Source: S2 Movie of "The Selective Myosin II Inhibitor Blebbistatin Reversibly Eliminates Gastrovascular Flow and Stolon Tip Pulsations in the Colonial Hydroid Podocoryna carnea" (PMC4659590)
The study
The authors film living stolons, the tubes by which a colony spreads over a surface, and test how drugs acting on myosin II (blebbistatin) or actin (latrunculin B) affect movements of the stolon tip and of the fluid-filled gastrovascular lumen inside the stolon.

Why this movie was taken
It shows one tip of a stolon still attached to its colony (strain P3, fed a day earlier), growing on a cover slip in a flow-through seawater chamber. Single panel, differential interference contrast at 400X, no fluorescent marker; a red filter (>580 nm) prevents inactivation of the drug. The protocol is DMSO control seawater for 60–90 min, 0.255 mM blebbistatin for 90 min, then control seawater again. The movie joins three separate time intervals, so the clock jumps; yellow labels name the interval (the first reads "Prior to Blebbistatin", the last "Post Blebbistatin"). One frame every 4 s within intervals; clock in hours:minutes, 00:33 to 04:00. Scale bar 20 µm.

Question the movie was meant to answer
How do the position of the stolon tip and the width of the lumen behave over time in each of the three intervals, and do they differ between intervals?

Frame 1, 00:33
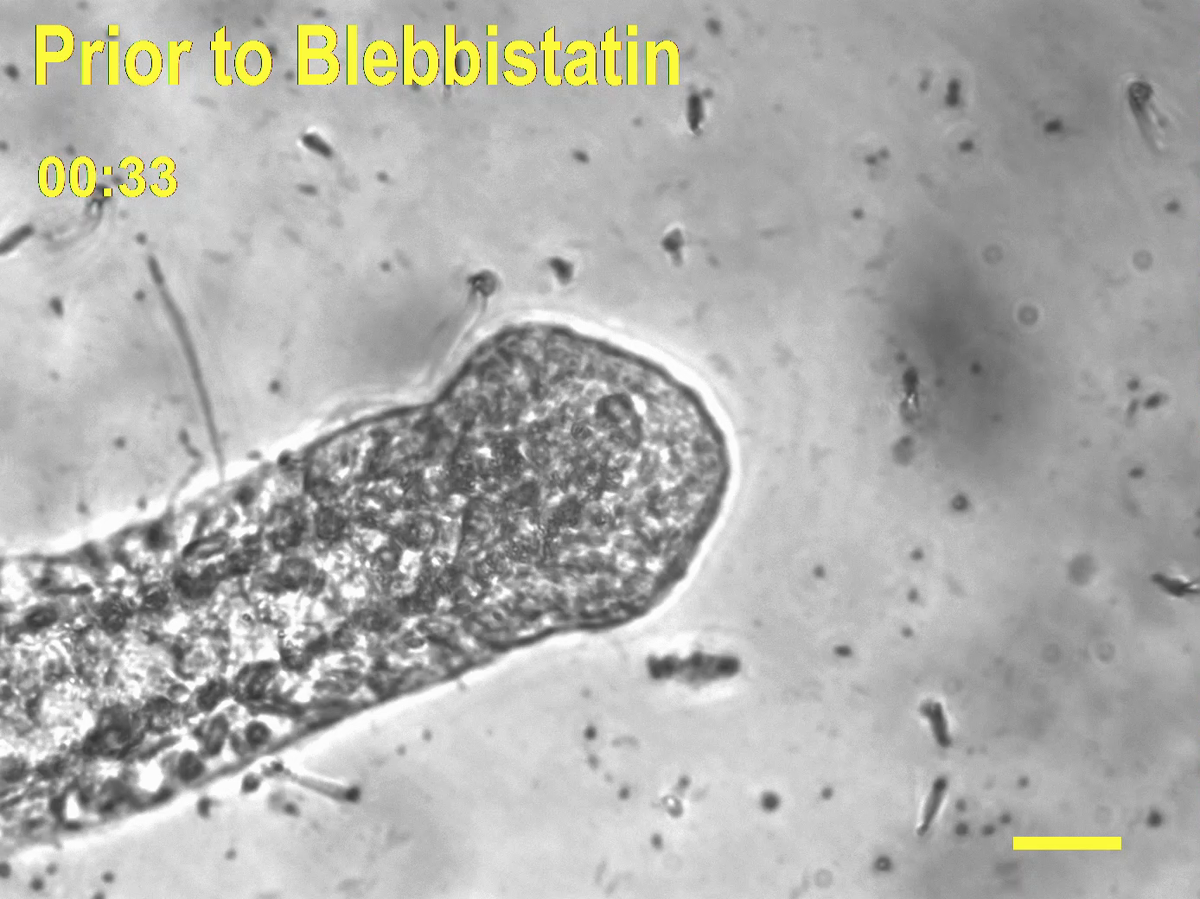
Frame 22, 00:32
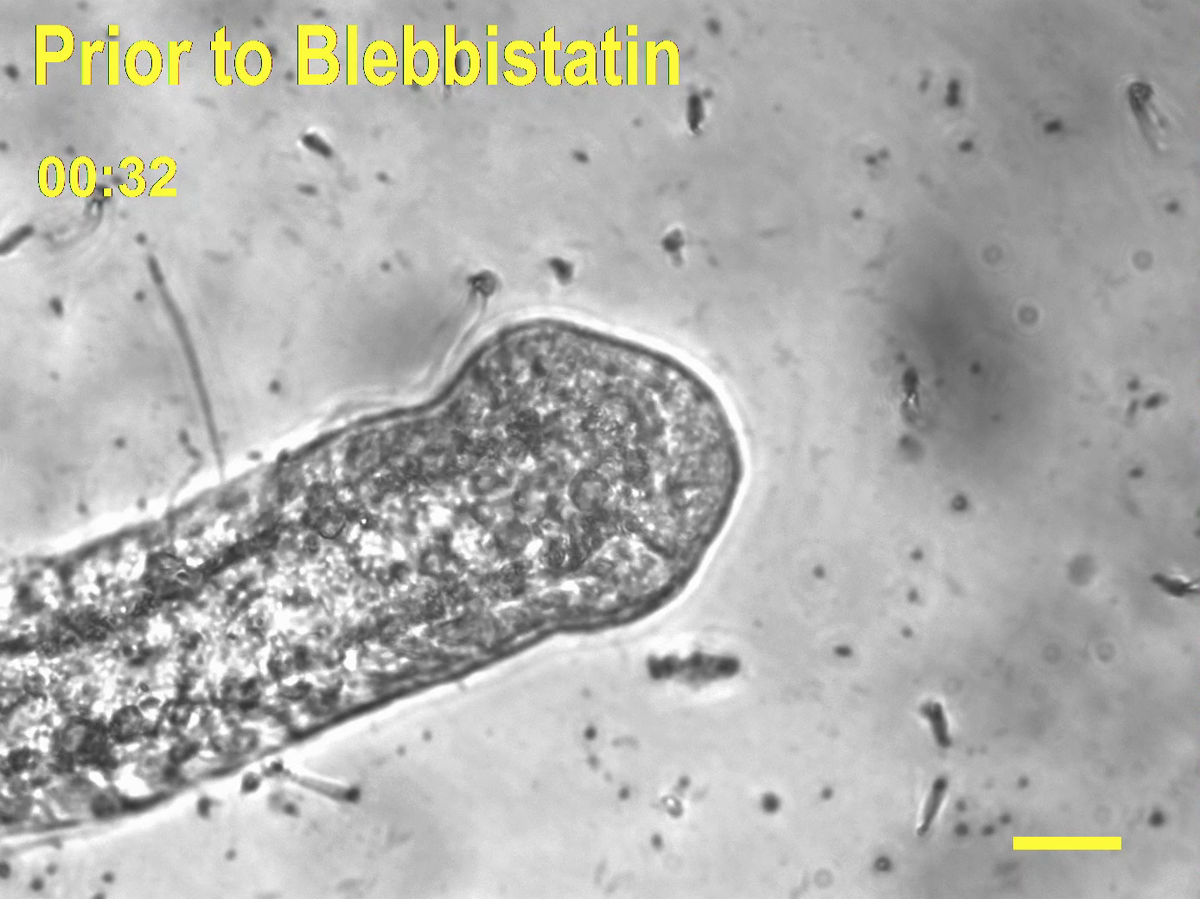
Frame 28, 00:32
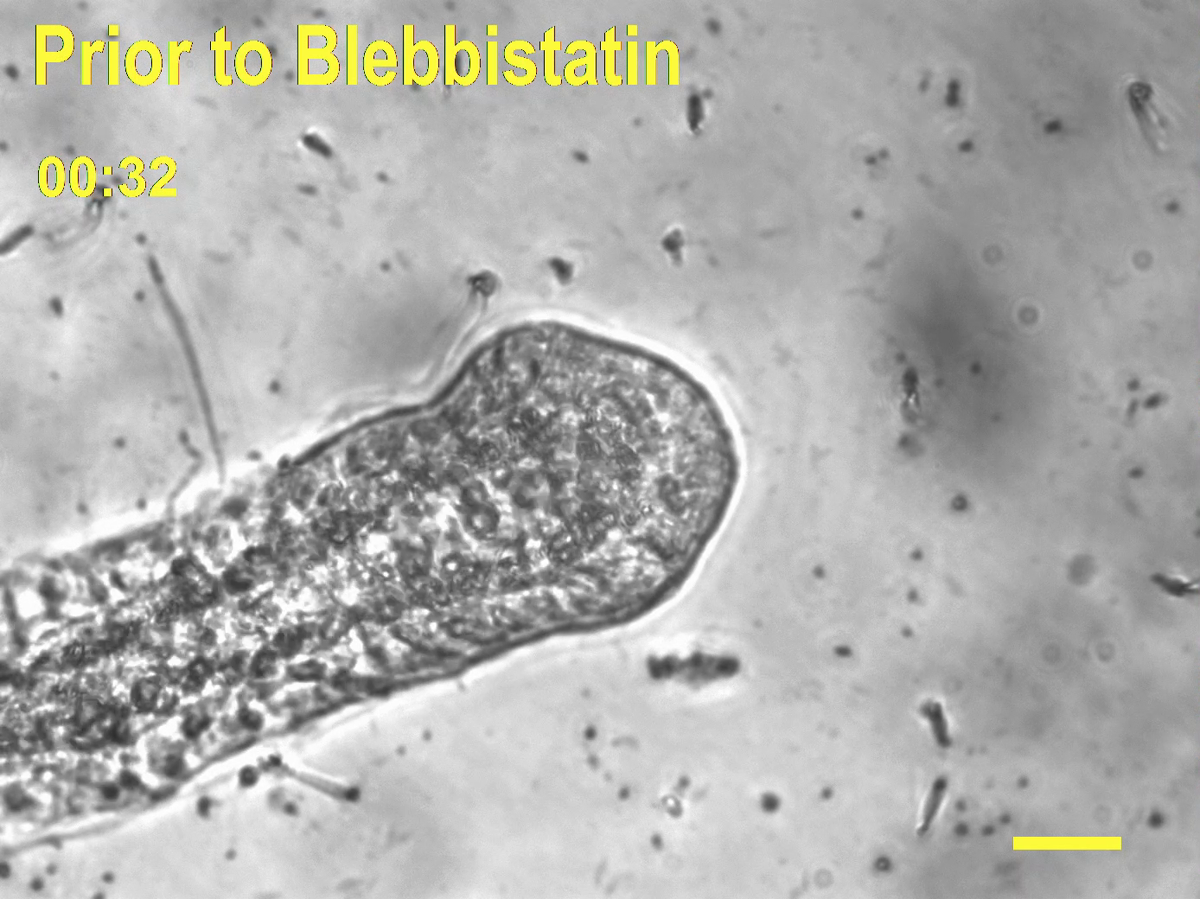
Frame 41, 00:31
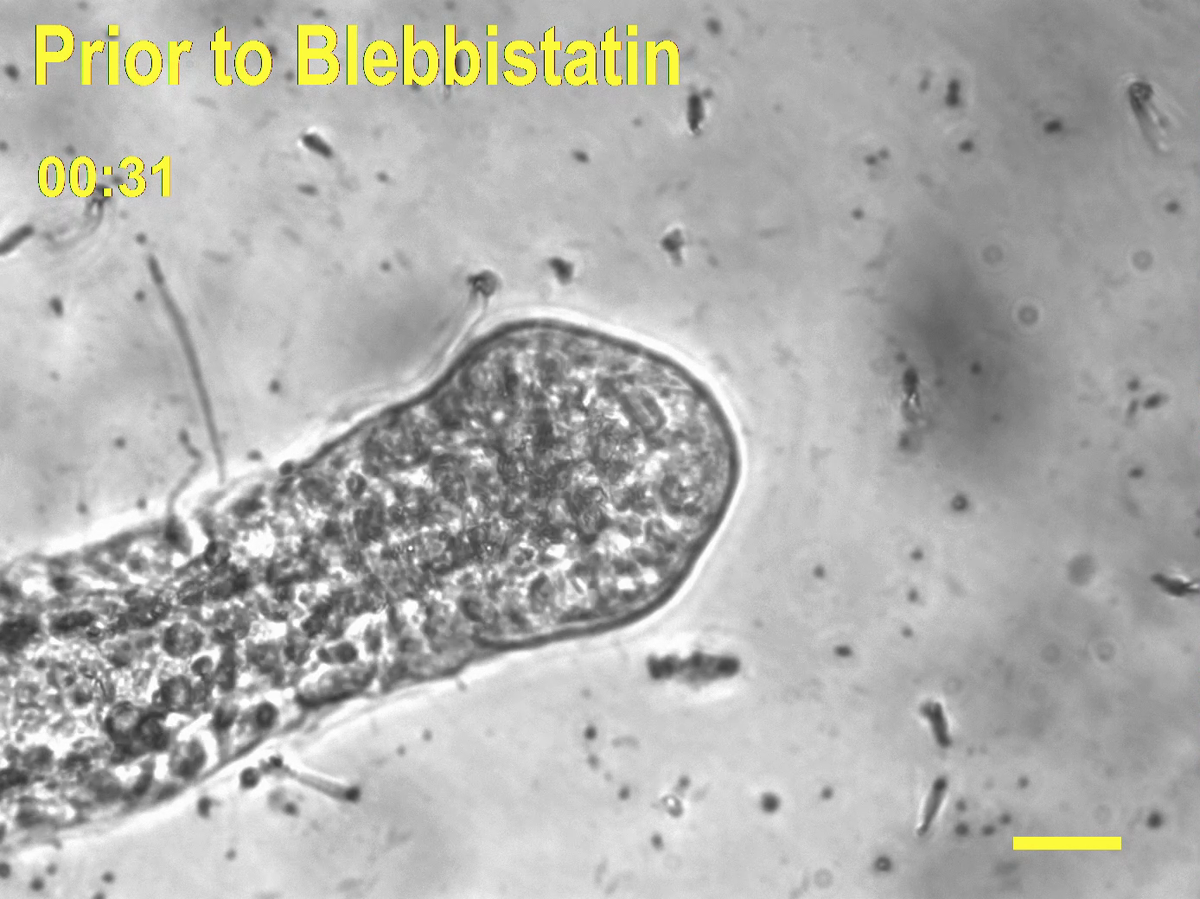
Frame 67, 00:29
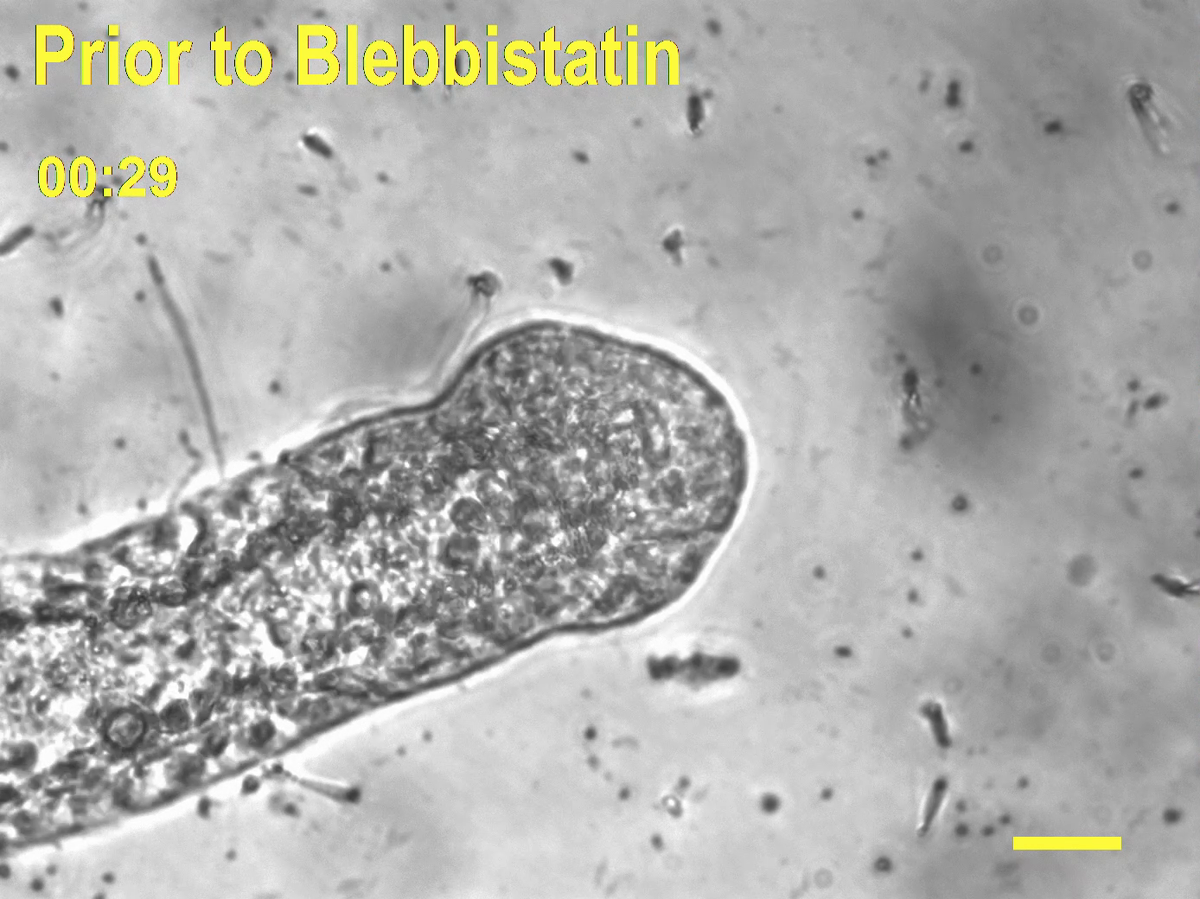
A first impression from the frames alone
Control clock counts down: either the labels or the control frames may be reversed. The printed clock falls from 00:33 to 00:24 across the control frames but rises in both later intervals. A single forward clock would fit the stated protocol well: control early, 02:26-02:35 late in a 90 min drug exposure, 03:51-04:00 late in washout. My 'countdown to drug' reading may therefore be wrong, and the control clip may run backward or carry reversed labels. If it runs backward, the fast advance becomes a fast retraction, net gain becomes net loss, and the lag between lumen and tip changes sign. Two things favour frame order being true: the tip gains ground in that order, as it does after washout, and the sequence (closure, then withdrawal as the lumen reopens, then advance with filling) matches the washout interval. The direction of time still affects every control-versus-washout comparison of speed and phase.

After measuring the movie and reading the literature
Control clock counts down to drug; frames forward
In this film the control clip's clock really runs downward, but most likely because it shows time left before the drug: its tip movements match the published growth trace when played as shown and do not match when reversed.

What could not be tested comes first: the original timestamps were out of reach, the lumen kymograph was not matched, and frame direction was tested in one movie only, S2.

A growing hydroid stolon tip creeps forward by pulses: it advances, pauses, withdraws abruptly and advances again. Whether time runs forward in the control clip decides whether that is growth or shrinkage.

The oddity is real. The S2 control clock falls from 00:33 to 00:24, one minute every 15 frames, and rises in both later clips. Both other movies with a pre-drug interval also count down (2 of 2): S3 from 00:53 to 00:44, and S4 from 00:10 to exactly 00:00, restarting at 00:05 under 'Latrunculin'. The drug-free S1 counts up. A published S4 image is dated 7:52 after latrunculin addition and resembles S4 frames labelled 00:07. A countdown to drug addition is the simplest reading, though the paper never states it.

A countdown does not prove that frames play forward. I tracked the S2 tip and slid its trace along the published control trace (Fig 5B), read by hand. As displayed, it fits best at 70.15 min, r=0.92, residual 0.83 um; 7 of 7 landmarks fall within 0.15 min. Reversed, the best fit is r=0.63 with twice the residual. Forward won in 100 of 100 jittered digitisations, and mismatched stretches of the figure never exceeded 0.86. Fig 5A turns red near 104 min, 33.9 min after the matched start: the printed 00:33.

Against this, late dip depths differ between movie and figure; the background arrow-of-time test was mixed on clips of known direction; position offsets between movie and figure disagree among clips; and Table 1's growth rate for this series is about twice the slope of Fig 5A. None favours reversal, but they show the figure is not a perfect ruler.

So in S2 the advance stays an advance and net gain stays gain. Any lumen-tip lag is untested here.

One caveat emerged. The clip labelled 'Blebbistatin' has a single shallow dip matching Fig 5D from 349.9 min (r=0.97), about 146 min after drug removal, and Fig 5A draws that box as after treatment. That the later clips count from removal is inference: the washout clip fits about 5 min late, with close runners-up.

Verdict: true observation, concern not supported, an undocumented clock convention, no new biology.

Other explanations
(a) Frames reversed, clock absolute (about 1%): needs the clip at 24-34 min, mostly outside box B although the legend says S2 shows the Fig 5 intervals. Reversed fits near 33 and 31 min give r=0.20-0.24; the 24-30 min part was only inspected in Fig 5A, where trough spacing is loosely similar but troughs do not deepen with time as reversal needs. (b) Frames forward, digits reversed on an absolute clock (about 2%): also 24-34 min, so Fig 5B cannot fully test it, but the trace has a distinct match at onset minus 33.9 min, and 2 of 2 sister movies would share the mistake. (c) Frames reversed and countdown (<1%): no reversed fit near 70 min. (d) One forward clock from the start of recording (the reader's reading; <2%): the 'Blebbistatin' clip's single dip fits Fig 5D at a 349.9 min start (r=0.97), not 146 min. That dip is symmetric (reversed r=0.97), so it dates the clip but not its direction.

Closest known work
PMC4659590 (source, opened): Fig 5B is the same tip recording in true order; only the clock convention is unstated. PMC3743812 (opened): describes tip pulsations and says maximal retraction occurs when the stolon lumen has emptied; background only. PMC4567339, PMC4892489 and PMC4582120 seen as search openings only. No correction or comment on the movie came up in 3 searches. Left as new: nothing biological, only an undocumented label convention.

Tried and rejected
Background debris as time's arrow: supportive in S2 control, mixed on S2 clips of known direction, uninformative in S3/S4. Tip displacement between clips as a dating method: movie-to-figure offsets are 51.2, 47.9 and 40.9 um, unexplained, so rejected; this counts against a simple common scale or axis. Waveform: plateau-to-next-peak gain is positive in 2 of 2 full cycles of the forward movie (+1.1, +1.7 um) and in 9 of 10 published cycles, one being -1.3. Post-clip edge jumps were masked. Lumen width and lumen-tip lag were not measured.

